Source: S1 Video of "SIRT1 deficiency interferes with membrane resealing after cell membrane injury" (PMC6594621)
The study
The authors study the protein deacetylase SIRT1 in mouse skeletal muscle and in the mouse muscle cell line C2C12. In the cultured cells they injure the plasma membrane with a laser and test whether blocking or knocking down SIRT1 changes what follows.

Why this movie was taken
It is the vehicle (PBS) control for cells treated with the SIRT1 inhibitor nicotinamide (10 mM, 12 h). Undifferentiated C2C12 myoblasts are bathed in 10 µM FM1-43 (green), a membrane-impermeable dye used to report dye entry into injured cells. A 1 × 1 µm area is irradiated with a 405 nm laser, five times over about 20 s, after about 20 s of imaging before injury. Single confocal view, 100x objective, about 5 s per frame; the printed clock runs from 0:00:00 to 0:04:44. The white arrow is not explained in the caption; it probably marks the laser site. The scale bar length is not stated for the movie (20 µm in the related figure panel).

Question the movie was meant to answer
In control cells, how do FM1-43 fluorescence and the cell membrane behave before and after laser injury, where, and over what time?

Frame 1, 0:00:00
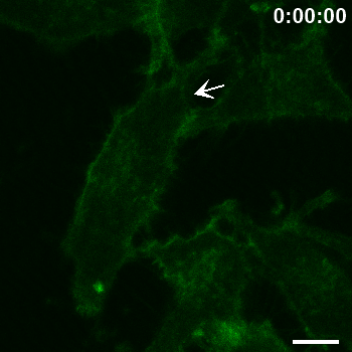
These C2C12 myoblasts still have intact plasma membranes, so FM1-43 is held outside and labels mainly their surfaces. The dye fluoresces strongly only once it inserts into lipid, and its charged head group keeps it from crossing the bilayer. Accordingly, the cells show thin, faint outlines, brighter where ruffled edges and contacts with neighbours stack membrane together, while the bath stays dark. The weak mottled signal over the cell bodies probably comes from upper or lower surface membrane caught in the optical section, and the few bright spots, such as one near the far tip of the elongated cell, are probably endocytosed dye or folded membrane.

The laser will test how this barrier fails and recovers. A tear would let dye reach the abundant internal membranes and brighten the cell from the wound. It would also admit calcium, which in muscle cells draws annexins and dysferlin to the injury (PMC7565960). Dye entry should slow once the hole closes, although dye already inside would keep glowing.

At the arrow, the elongated cell's upper end meets its neighbours beside a dark oval. That oval is about as dark as the bath, so it is more likely a gap between cells or a large vacuole than a nucleus. No focal brightening is present there. This is the uninjured baseline, with SIRT1 uninhibited.

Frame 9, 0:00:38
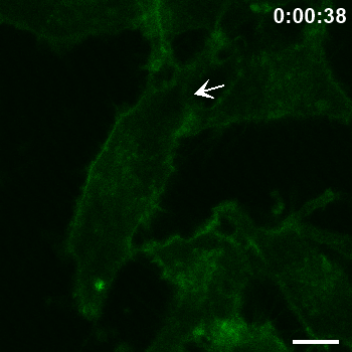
The laser has now hit the elongated myoblast, and its first visible effect is a loss of FM1-43 signal, not a gain. Between 0:20 and 0:25 the upper end of the cell beside the arrow darkens abruptly; signal above the bath falls by about a third in the cell body there and by about a quarter on the border at the arrow. Membrane farther along the same cell and in the neighbours hardly changes, which argues against a focus shift. The step comes when the first 405 nm pulse is scheduled, so it is probably bleaching of surface dye, and it supports reading the arrow as the wound site.

By 0:38 the wounded end is still dimmer than before injury, with only slight recovery at the border. Each further pulse probably bleaches dye as fast as unbleached dye returns through the membrane and from the bath. That loss could mask a small leak, so this frame shows that the laser reached the cell but not yet whether the bilayer is open. Nothing here is evidence of repair.

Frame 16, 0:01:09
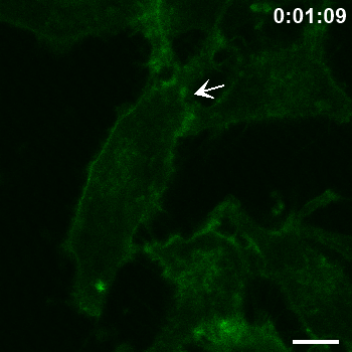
FM1-43 is now accumulating at the wounded end of the elongated myoblast. The loss of signal during irradiation reverses at about 0:44, just as the scheduled pulses end. By 1:09 the border at the arrow is about twice as bright as before injury, measured above the bath, and a small spot has emerged there from about 0:54. The adjoining cell body, first bleached, has passed its starting level by about 1.4-fold, while the middle and far end of the same cell have not risen.

This gradient from the wound is what dye entering through a breach and staining internal membranes would give. The bleached membrane should only return to its old level by dye exchange, so the overshoot points to new dye-accessible membrane, either inside the cell or newly added to its surface. The brighter contacts and the cell's upper margin could also include folding or thickening as the end contracts. In other injured muscle cells calcium entry drives repair proteins to such a site (PMC7565960), but neither calcium nor those proteins are labelled here. Injury is therefore probable, and since dye is still rising, resealing cannot yet be judged.

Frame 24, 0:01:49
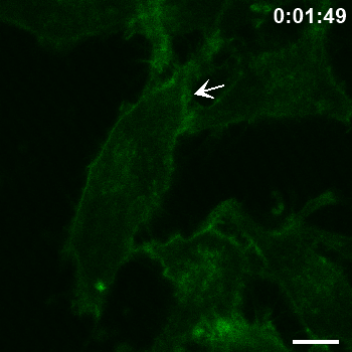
The wound of the elongated myoblast has organised into a small dye-lined ring, while dye gain in this end of the cell starts to slow. From about 1:24 the spot at the arrow opens into a ring with a dark centre, about 2.5 µm across if the bar is 20 µm as in the related figure. It is sharpest at 1:29, then loses contrast as the border around it brightens, but a faint dark centre is still there at 1:49. The 1:09 spot is therefore better read as the start of this ring. It may be a vacuole or swollen vesicle, an infolding, a small bleb in cross-section, or the rim of the lesion.

The cell body beside the wound is now about 1.8 times its pre-injury level above the bath, and the border at the arrow about 2.8 times; the border stopped rising near 1:34. The middle and far end of the cell remain near baseline. Dye has thus probably entered, but only the wounded end has taken it up. In human myotubes, a rise limited to the wound area for 70-90 s followed by a plateau is the pattern of a repaired cell (PMC7409186). The slowing here fits the start of closure, though it needs longer to be sure.

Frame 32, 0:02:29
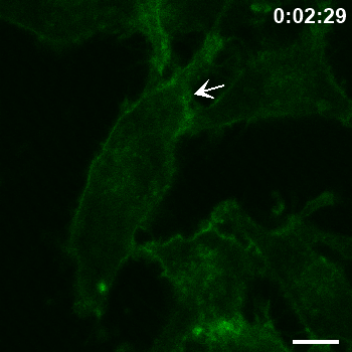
The elongated myoblast has sharply slowed its uptake of FM1-43, about 105 s after irradiation should have ended. The border at the arrow has stayed level since about 1:34, at nearly three times its pre-injury signal, and the cell body beside it is only slightly brighter than at 1:49, at about twice its starting level. The far end has not brightened. An open hole should keep feeding dye to internal membranes and push a front down the cell, so a breach that has largely or wholly closed is the best reading. Dye already bound inside would explain why the brightness stays instead of falling. A tiny residual leak cannot be excluded.

The dye-lined ring persists at the arrow through this interval, on a border that is now continuously labelled. Next to it the upper margin of the cell and the process leaving it are broader and brighter, and the dark space they enclosed has narrowed to a wedge, so this end of the cell is also changing shape.

Far from the wound, a thin membrane strand closes over the outer side of the dark gap at the lower contact. On the lower neighbour's ruffled edge a second, larger dye-lined ring is becoming visible from about 2:19. Both are probably ordinary actin-driven edge remodelling.

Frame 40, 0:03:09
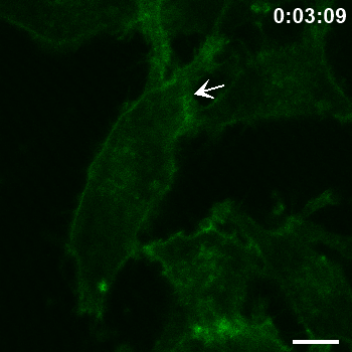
The elongated myoblast's wounded end is holding nearly steady. The border at the arrow is no brighter than at 2:29, and the cell body beside it has gained only a little, staying at about twice its pre-injury level; the far end is unchanged. Compared with the steep gain between 0:44 and 1:34, dye uptake near the wound is now several times slower, which supports a closed or nearly closed breach. The small ring stays in place at the arrow, at times only faintly resolved, so it is a lasting structure and not a passing vesicle.

The slow gain that remains need not be leakage. The lower neighbour, with no apparent wound, has brightened over its body since about 1:49, probably through endocytosis of dye or a slow change in the membrane lying in the optical section.

At the lower contact, the thin strand over the dark gap fades from about 2:49, leaving the gap more open, and the neighbour's tip becomes a compact bright point, joined only faintly to the elongated cell. Along that neighbour's ruffled edge its dye-lined ring remains, brightest where it joins the edge, perhaps a bleb, a folding ruffle or a forming macropinosome. Rings of this kind therefore do not prove injury by themselves; at the arrow it is the place and the timing, together with the dye gain around it, that tie the ring to the wound.

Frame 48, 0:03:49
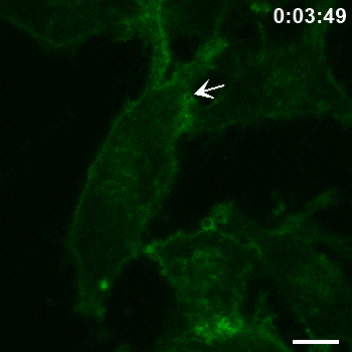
The elongated myoblast still confines the injury to its upper end. The cell body beside the wound stays at about twice its pre-injury FM1-43 signal, hardly changed since 3:09, and the far end has not brightened. More than three minutes after the pulses began, this near-plateau is hard to reconcile with a large open hole and fits a resealed membrane with dye retained inside.

The ring at the arrow sharpens again between about 3:24 and 3:49, in the place it has occupied since it formed, and the border just below it has become a broader, brighter patch. Membrane is probably being gathered or folded at the wound. In human myotubes, electron microscopy shows extended plasma membrane packed with vesicles at the repair site (PMC7409186), but the dye cannot tell such a plug from a vacuole, a bleb or a contracted edge.

The neighbour's larger ring stays on its ruffled edge with a more complete outline, again with no apparent wound there. The middle of the elongated cell is now slightly brighter, but the lower neighbour's body has brightened more, so this late general gain is probably endocytic uptake or focus. The dark gap at the lower contact remains.

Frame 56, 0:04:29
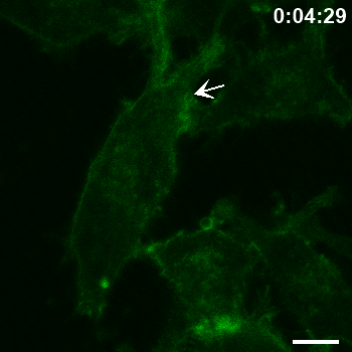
The elongated myoblast keeps its FM1-43 gain local about four minutes after irradiation began. The wounded end creeps up to about 2.4 times its pre-injury signal above the bath, and the middle of the cell to about 1.2 times, while the far end is still unchanged. A gain this slow could be a small residual leak, dye redistributing from the wounded end, or the same endocytic uptake or focus change that brightens the lower neighbour. It does not look like renewed rupture.

The ring at the arrow remains, with its dark centre still visible, on top of a broad, bright stretch of border. Damaged membrane has thus neither spread as an open lesion nor been visibly removed; a stable vacuole, infolding or bleb at the wound explains it better than a passing repair vesicle.

Along the same cell's free edge, well below the arrow, a small hook-shaped fold becomes clear by 4:24 to 4:29 among fine FM1-43 puncta. These probably reflect edge folding or endocytic uptake and not dye spreading from the wound.

The neighbour's ring has stayed at the outer side of its edge without moving inward, so a bleb or stable fold now seems likelier than a macropinosome.

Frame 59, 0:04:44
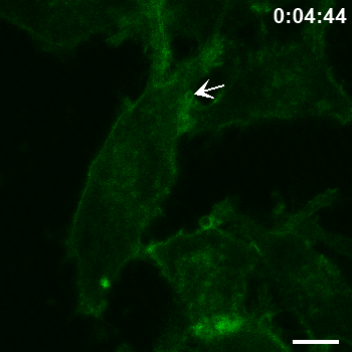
The elongated myoblast ends the recording with a local, retained FM1-43 gain at its wounded end and no dye front beyond it. Above the bath, the border at the arrow is about three times and the adjoining cell body about 2.4 times as bright as before injury, while the far end is unchanged. Most of that gain came in the first minute or so after irradiation; since about 1:54 the wounded end has brightened at about a fifth of the early rate. An unrepaired cell should instead keep filling. The slow remainder could be a trace of leak, endocytosis or a small focus change.

The dye-lined ring is still at the arrow, as it has been since about 1:24, now drawn out at the upper end of the bright border, and the rim of the neighbouring dark space is sharp. The neighbour's ring likewise stays at its outer edge, and the lower contact holds.

Overall, this control cell shows bleaching at the laser hit, a brief local dye gain, then a near-plateau with a stable membrane ring at the wound. That is what resealing with SIRT1 uninhibited would look like, but one cell without a calcium signal or repair marker cannot show the mechanism.

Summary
An intact myoblast membrane holds FM1-43 outside, where the dye stains surface lipid. A tear lets dye reach internal membranes and lets in calcium, which draws annexin and dysferlin to the injury in other muscle cells (PMC7565960). Here the elongated myoblast showed only surface staining at 0:00. Between 0:20 and 0:25 its upper end beside the arrow darkened abruptly, probably laser bleaching. From about 0:44 the signal reversed and overshot: by 1:49, above the bath, the border at the arrow was about 2.8 times and the adjoining cell body about 1.8 times as bright as before injury. Uptake there then slowed about fivefold, ending near 2.4 times in the cell body, while the far end never brightened. A spot at the arrow (0:54–1:09) became a dye-lined ring by 1:24 and stayed until 4:44, varying in sharpness. Meanwhile edges and contacts remodelled, probably through cortical actin, and an apparently untargeted neighbour formed a ring from about 2:19. The cell was probably breached, took up a little dye locally, and largely resealed within about a minute of the last pulse.

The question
Largely. Before injury (0:00–0:20), FM1-43 marks the control cell's outline, folds and contacts. During the scheduled irradiation (0:25–0:43) the wounded end loses signal. From 0:44 to about 1:50 it gains dye at the arrow and in the cell body next to it, then nearly levels off; the cell neither ruptures nor collapses. A local rise of 70–90 s followed by a plateau is the signature of repaired human myotubes, and a strong, extensive rise that of unrepaired ones (PMC7409186). In the study's nicotinamide movie (S2), the same early darkening is followed by dye filling much of the cell, with regions away from the wound still brightening at the end. The contrast fits impaired resealing when SIRT1 is inhibited, but it is one cell against one, and wound size may differ. Closure is inferred from slowed dye gain, since the hole itself is not seen.

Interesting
1. The laser leaves a mark before any dye enters: the wounded end dims at 0:25 and stays dim until 0:43. I am confident the dimming is real and local, moderately confident it is bleaching and not membrane moving out of focus. A volumetric scan during the pulses, or a second membrane dye insensitive to 405 nm, would separate these.

2. Membrane at the arrow forms a dye-lined ring about 2.5 µm across (if the bar is 20 µm) that lasts from 1:24 to 4:44. It could be a vacuole, infolding or bleb. I am confident that it persists, but my confidence is low that it takes part in repair, because the neighbour's edge makes a larger lasting ring (from about 2:19) with no apparent wound. Fast z-stacks with a calcium reporter and tagged dysferlin or annexin, plus unirradiated controls, would test this.

3. The elongated cell's wounded end keeps brightening slowly after 1:54, and the unwounded lower neighbour's body brightens by about 1.6-fold over the movie. The neighbour's gain is probably endocytosis or a focus change, so the wounded cell's late gain may be too; a trace leak remains possible. Adding a second impermeant dye after two minutes would show whether the membrane is truly sealed.

